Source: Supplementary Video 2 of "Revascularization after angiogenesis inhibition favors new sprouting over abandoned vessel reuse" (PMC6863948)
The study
Sutures in the cornea of male wild-type Wistar rats induce vessel growth for 7 days; they are removed for 30 days so that vessels regress, then the same cornea is re-sutured. After regression the tissue holds persistent vessels, which still carry restricted flow, and empty basement membrane sleeves left by fully regressed vessels.

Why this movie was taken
To look at vessels in the living animal at day 4 after re-suturing. It is label-free, greyscale in vivo confocal microscopy (Heidelberg HRT3 with Rostock Corneal Module); brightness is reflected light, with no fluorescent marker. Single panel, 384 by 384 pixels, 27 frames. Black arrows added by the authors mark places of interest in some frames. Motion artifacts from the animal's breathing are present. Frame interval and scale are not stated.

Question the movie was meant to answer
What do a persistent vessel and the tissue beside it look like at this stage, and is anything moving inside the structures seen?

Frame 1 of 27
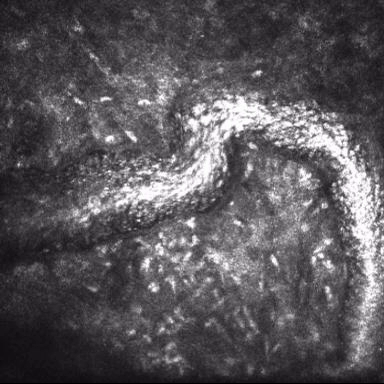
The cornea is normally free of vessels, and its clear stroma holds only keratocytes, nerves and a few immune cells. Here a first round of sutures drew vessels in. Most of these later regressed, leaving persistent vessels with restricted flow and empty basement membrane sleeves. Four days after re-suturing, injury signals such as VEGF and inflammatory cytokines would be expected to dilate surviving vessels, make them leaky and recruit leukocytes. The movie asks whether such a vessel is perfused and whether anything moves in the structures beside it.

A wide, sharply bending vessel crosses the tissue, its lumen filled with densely packed, strongly reflecting grains that are most likely blood cells, chiefly erythrocytes. The grains line up along the vessel's curve, which suggests flow, though one frame cannot prove it. The dark margin along parts of the column is probably the vessel wall or a cell-poor layer of plasma next to it. Its width suggests that this vessel is dilated and carrying blood again rather than barely perfused.

In the surrounding stroma, many compact or short, elongated reflective bodies cluster in the bend of the vessel, probably infiltrating leukocytes, although activated keratocytes could look similar. A faint thin line in the stroma beyond the vessel could be a nerve, a narrow capillary or an empty sleeve.

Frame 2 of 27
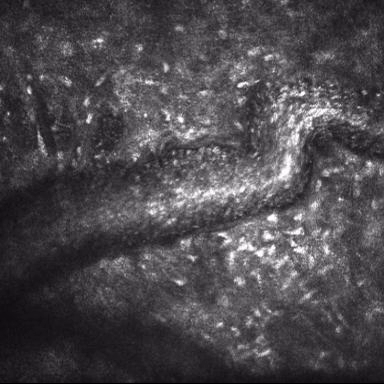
The persistent vessel still holds a broad column of blood cells, and the tissue around it has not visibly remodelled. The same S-shaped bend and the cell cluster below it reappear together, displaced as a unit, so the eye moved rather than the vessel. The lumen reflects less light, probably because the focal plane shifted, and this should not be read as emptying. Its grains form a different pattern, as flowing blood would, but the change of plane prevents any reading of speed or direction.

A dark border now follows both sides of the column upstream or downstream of the bend, supporting a wall or cell-poor plasma layer. Just outside it, bright stromal cells are compact or angular, and some seem to bear short processes; they are probably infiltrating leukocytes, perhaps including macrophages or dendritic cells.

Farther along the vessel, a narrow dark track flanked by elongated bright cells has come into view in the stroma. It could be an empty sleeve, a poorly perfused capillary or a stromal fold; nothing yet shows movement inside it.

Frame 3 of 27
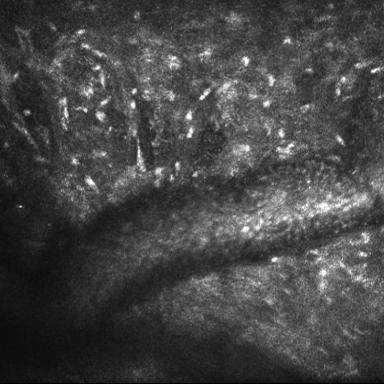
The persistent vessel keeps its broad column of blood cells along the segment leading away from the bend. The narrow track and its flanking spindle-shaped cell have shifted together with the vessel, so breathing or eye motion moved the field and no growth or migration is shown. The grains within the column again look different, consistent with moving blood, but a small focus change still prevents a flow reading. A few larger, rounder bright bodies near one edge of the column could be leukocytes slowing along the wall; a similar patch lay at about the same place before, but that is too little to call adhesion.

The newly exposed stroma beside the vessel holds scattered compact and elongated cells, probably infiltrating leukocytes, with some possibly activated keratocytes. Some line up in rows and arcs beside thin linear structures, as cells might if they followed capillaries, empty sleeves or nerves. The earlier track keeps its dark core between frames, but nothing visibly moves inside it.

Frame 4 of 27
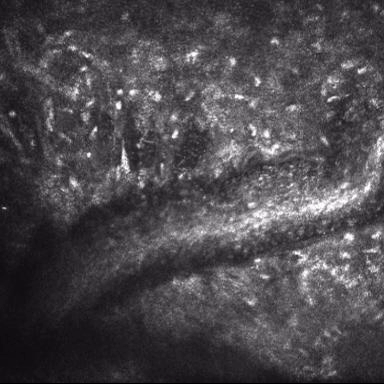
The persistent vessel is still filled with blood, and its cells now appear sorted across the lumen. A strongly reflecting, streaked core follows the vessel into its bend, while looser, separate grains lie on both sides, including within the darker border. That border is therefore not all wall or cell-free plasma, as I suggested earlier; part of it is lumen with sparser or less reflective cells. Faster axial flow with slower cells near the wall could produce this, but so could a focal plane cutting the column obliquely.

The rounder bodies I considered as possible leukocytes at the column's edge do not reappear at the matching place once the whole-field shift is allowed for, which weakens the idea that they were held there, though focus also changed.

Outside the vessel, the spindle-shaped cell and the rows and arcs of stromal cells moved together with the tissue, so no migration is shown. The dark track beside the spindle-shaped cell still shows no clear movement inside.

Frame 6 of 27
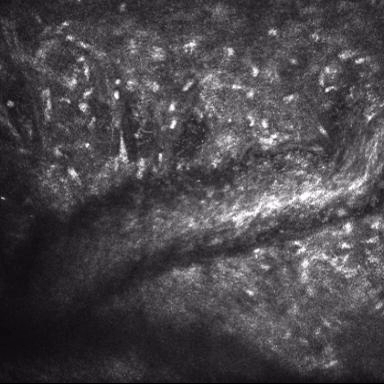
The blood cells inside the persistent vessel are rearranging while the tissue around them stays put, which is the best evidence so far that this vessel is carrying flow. The spindle-shaped cell, the cell pairs near it and the clusters below the vessel keep their mutual positions apart from a common shift, yet the lumen's grain pattern is replaced in each frame. The compact reflective core first turns patchy, then breaks into oblique streaks. A slight focus change may contribute, and without trackable cells, direction and speed remain unknown.

At the inner side of the bend, where the lumen was dark, fine curved streaks now run into the core. They are probably rows of blood cells, or cells smeared by moving during the scan, following curved streamlines. A side stream joining there or a shifted optical section could look similar.

The stromal cells show no migration, as expected if leukocytes crawl far more slowly than blood flows. The dark track beside the spindle-shaped cell shows no clear internal movement.

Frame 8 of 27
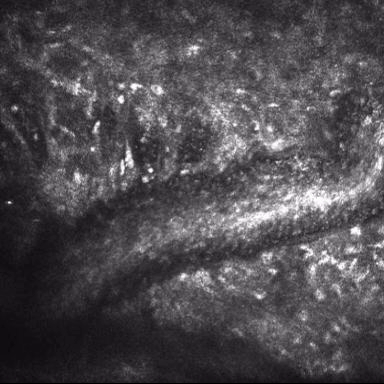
Blood cells keep moving through the persistent vessel, and this interval separates flow from focus better than before. Between frames 6 and 7 the stromal cells stay sharp and almost fixed, so the plane barely changed, yet the lumen's grain pattern is replaced. The curved streaks at the inner bend also break up and give way to a granular band, which fits passing rows of cells better than a fixed fold or fibre. The dense core keeps following the same path although its grains change, suggesting a stable stream with sparser cells toward the walls. Direction and speed remain unreadable.

In frame 8 many stromal cells vanish and others appear at once, including rounded cells beside the vessel. This is a depth change, since leukocytes could not arrive or leave together that abruptly. The spindle-shaped cell persists. At the new depth, reflective segments beyond it join into thin lines, possibly capillaries, sleeves or cells aligned along them; none shows clear internal movement.

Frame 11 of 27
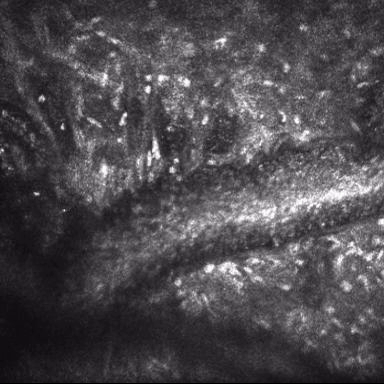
Blood keeps passing through the persistent vessel along a stable path. Between frames 8 and 10 the same stromal cells return to focus, including the compact bright cell just outside the lower wall, yet the grain pattern in the lumen differs. The reflective core still follows the bend. In frame 9 separate grains fill more of the lumen while many stromal cells are exchanged, so this is a different depth and not a surge of blood cells. Small bright points along the lower margin in frame 10 are not evident at matching places in frame 11; passing blood cells would fit better than firmly adherent leukocytes.

The stromal cells, now displaced as a group, show no migration. Around the spindle-shaped cell, several dark tracks run roughly parallel toward the vessel, possibly sleeves, capillaries or stromal folds. At the newly exposed far edge, grains lie in curved rows within a dark area, perhaps a second lumen, but a single view cannot show flow there.

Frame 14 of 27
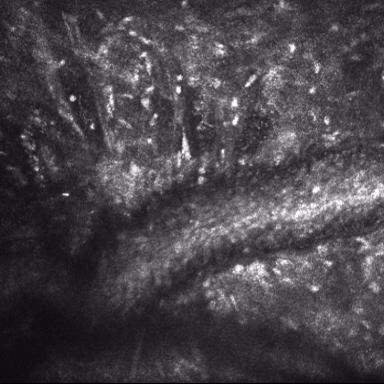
Blood is still streaming through the persistent vessel, and a larger cell now appears among the grains. Between frames 11 and 12 the stromal cells on both sides barely move or change focus, yet the lumen's grains are replaced and the bright core broadens slightly. By frame 14 the core is again made of fine oblique streaks along the vessel. On its stromal side lies one compact bright body, larger than the surrounding grains and with no counterpart at the matching place before. It is probably a leukocyte carried in the stream, though a slight depth change also exchanges some stromal cells, and one appearance cannot distinguish passing from rolling or adhesion.

Blood cells probably move in the second lumen at the far edge as well. Its coarse grains rearrange in each frame from 11 to 14, while the compact cells in the dark track beside it and a small reflective island of tissue next to the grains keep their pattern; a change of depth should have altered those too. A narrow, curved, blood-carrying channel beside a dilated vessel would fit a new sprout or capillary loop, though an older side branch could look the same.

Past the spindle-shaped cell, a dark oval patch with fine grains and arcs keeps its texture about as well as ordinary stroma, so nothing is shown to move there. The stromal cells shift together, with no migration.

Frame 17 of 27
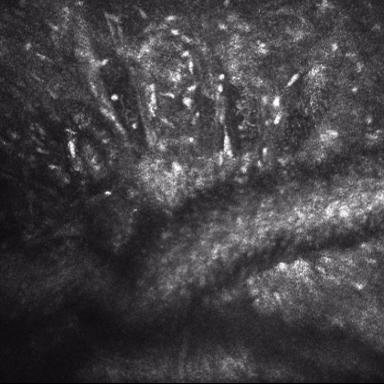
The large bright body among the blood cells has left its place by the next frame, so it was more likely a leukocyte carried by flow than one firmly attached to the wall. Blood keeps streaming: the core is streaked in frame 15, clumped in frame 16 and dimmer in frame 17, when a depth change probably contributes. Fine points pass through the dark lower margin in frames 15 and 16, so sparse blood cells do travel there.

At the opposite wall, just below the spindle-shaped cell, a small group of rounded bodies stays in place but changes its arrangement. These could be leukocytes adhering to or crossing the wall, blood cells passing at the lumen's edge, or perivascular cells seen at slightly different depths.

Blood cells probably keep moving through the second lumen too. Its rows of grains are repacked in every frame, and at frame 17 an elongated bright body, about three grains long, lies in line with one row, where only small grains were before. The tissue island beside the row stays the same, so focus is a poor explanation; a leukocyte or a clump of erythrocytes squeezed along a narrow channel would fit.

The neighbouring dark track with reflective borders holds two compact cells that stay fixed relative to it. It shows no brisk flow, which fits a sprout not yet perfused, a stagnant capillary or a sleeve.

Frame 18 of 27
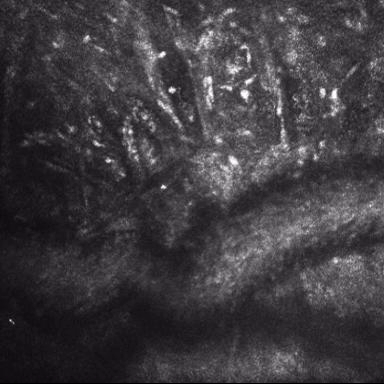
Blood is still passing through the persistent vessel while the tissue around it holds its arrangement. The whole field slid along the vessel, but the stromal cells keep their mutual spacing. The lumen does not match its previous pattern after that shift: the coarse clumps in the core give way to finer oblique streaks. Replacement of blood cells by flow fits this, although the dimmer stroma along the lower wall suggests a slight depth change too.

The rounded bodies just below the spindle-shaped cell reappear in nearly the same grouping, so they are not drifting with the stream. Adherent or emerging leukocytes, or perivascular cells, remain possible. The two compact cells in the dark track are also still in place, again arguing against brisk flow there.

The second lumen now comes into view nearly whole, as a loop. Two rows of reflective grains join at the end away from the main vessel, forming an arch around the small island of tissue, and both limbs run back toward the main vessel. The elongated body that lay in one limb has been replaced by separate grains while the island keeps its pattern, so cells are probably moving through the loop. A looped new sprout or capillary fits better than an empty sleeve, but its junction with the main vessel cannot be made out.

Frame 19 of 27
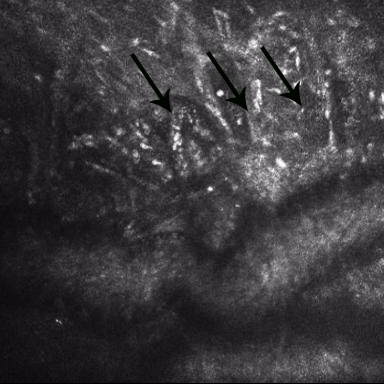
The persistent vessel has new sprouts beside it, which the authors mark here with three arrows. At the first, the loop is capped by a dark, rounded rim, probably the sprout's wall, with fine grains crowded beneath it. They are most likely blood cells inside, since they have been repacked again while the tissue island between the limbs and the scattered cells beside the loop stay put. Each limb is only about 15 µm wide, if the instrument's nominal 400 µm field applies (PMC13316519).

The second arrow lies at the border of the dark track, which narrows toward the main vessel. Its two compact cells keep their places, so it is probably a sprout that holds cells but carries no brisk flow. The third points into stroma roofed by an arc of cells near the spindle-shaped cell; no wall or moving content can be made out there. In the companion movie, an unperfused sleeve is a thin, straight reflective cord fixed to a vessel, unlike the loop. In this model, relapse after long regression is attributed to dilation of persistent vessels followed by de novo sprouting, without reuse of sleeves (PMC8080572).

The main vessel is still perfused and continues past a sharp notch, although its column is patchier and dimmer, with focus probably contributing. The rounded bodies along its wall also stay put.

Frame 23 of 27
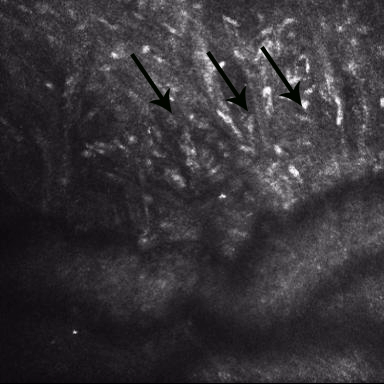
Blood cells are very probably moving through the looped sprout at the first arrow, so it already has an open lumen. Between frames 19 and 22 the spindle-shaped cell, the cells in the neighbouring track and the tissue island inside the loop hold their pattern, yet the loop's grains rearrange each time: fine grains trace an arch over its top in frame 20, then larger, sparser bodies sit there in frame 21, and the limb beside them is repacked by frame 22. A loop with two limbs toward the main vessel would give blood a way in and out, which a blind sprout lacks. Direction is unreadable, and the junctions are not seen.

The second arrow's track still holds its two cells through frame 22, consistent with a sprout that contains cells but is not yet flushed by flow. At the third, no flow can be traced. None of the three visibly lengthens, as expected if growth takes hours.

By frame 23 the loop blurs and several stromal cells change together, a depth shift rather than emptying. The main vessel keeps its broad blood column, with changing grain.

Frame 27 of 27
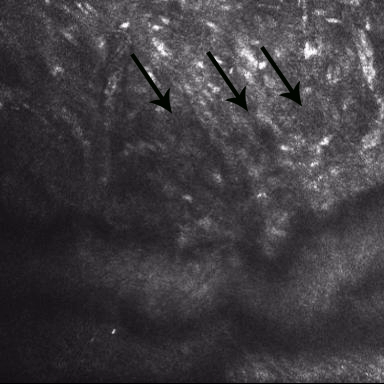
Blood is probably still passing through the persistent vessel as the movie ends. From frame 25 to 27 the stromal cells near the vessel wall largely keep their spacing, while the fine grain of the blood column changes and faint oblique streaks return. The lumen is dimmer than earlier, so this is weaker evidence than before, but the vessel keeps its width and bend, with no sign of closure.

The exchange of stromal cells between frames 23 and 25 is a change of depth. At the new level, an elongated bright body leads into a wider granular band that tapers toward the vessel. It may be another sprout or narrow capillary packed with blood cells, or cells lining a sleeve; its outline persists while its brightness varies, which does not establish flow.

The looped sprout is no longer resolved, so its probable perfusion rests on the earlier frames. Tissue has also slid beneath the fixed arrows, so they no longer mark the same structures. The sprouts were already present when the recording reached them, and neither their growth nor cell migration is visible, as expected for processes slower than this short clip.

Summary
Re-suturing supplies injury signals that would be expected to dilate surviving vessels and recruit leukocytes. With no frame interval given, events can be timed only by frame.

The persistent vessel is packed with reflective grains, most likely erythrocytes, and measures roughly 80–95 µm between its outer margins if the instrument's nominal 400 µm field applies (PMC13316519). Its grain pattern is replaced while nearby stromal cells stay almost fixed (frames 4–7, 11–12), so blood is very probably flowing. A dense core runs between sparser margins. A larger body, probably a leukocyte, lies in the stream at frame 14 and has left its place by frame 15.

Beside it lie narrow structures, three of which the authors mark as new sprouts (frame 19). One is a loop, the "second lumen" first noted at frame 11. Its contents rearrange in every frame from 11 to 22, while the tissue island between its limbs holds its pattern; a larger elongated body occupies one limb only at frame 17. The neighbouring dark track keeps its two cells in place. In the inflamed stroma, compact cells, probably leukocytes with some keratocytes, keep their mutual spacing. Breathing shifts and depth changes explain most wholesale changes, including later dimming. The sprouts are seen already formed; no growth, migration or closure is visible through frame 27.

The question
The movie answers much of this. The persistent vessel is a wide, bending, blood-filled channel, and cells almost certainly move inside it, best shown in frames 6–7 and 11–12, where the stroma acts as a fixed reference. The tissue beside it holds scattered immune-like cells and new lateral sprouts. Cells very probably move through the looped sprout at the first arrow (frames 11–22). The second arrow's track contains cells but shows no brisk flow through frame 22, and at the third no moving content can be traced. In this model, relapse after long regression is attributed to dilation and reperfusion of persistent vessels and then de novo sprouting, not to refilling of sleeves (PMC8080572). The movie fits that but cannot show it alone: it gives no speed or direction, does not identify the cells, and does not show the sprouts' junctions with the main vessel.

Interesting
First, perfusion differs between neighbours: the loop's contents change in every frame, while two compact cells in the adjacent track stay put. A sprout may carry flow only once it closes into a loop with a way in and a way out, while a blind one holds stagnant cells. Confidence is high for the difference and low for the cause. Intravenous fluorescent dextran, then collagen IV and CD31 staining of the same site, would test this and exclude a sleeve.

Second, the dense core with sparser margins (frames 4, 11) could reflect axial migration of erythrocytes in a dilated, slow vessel, leaving room for leukocytes near the wall. Confidence is moderate for the pattern and low for the cause, since an oblique section looks similar. Fast line scans and depth stacks could decide.

Third, rounded bodies at the wall below the spindle-shaped cell rearrange between frames 11 and 16, then keep their grouping from 17 to 19. This could be a site of leukocyte adhesion or exit, though passing blood cells, pericytes or perivascular macrophages are possible. Confidence is low. Labelled leukocytes with CD45, NG2 and ICAM-1 staining would distinguish these.

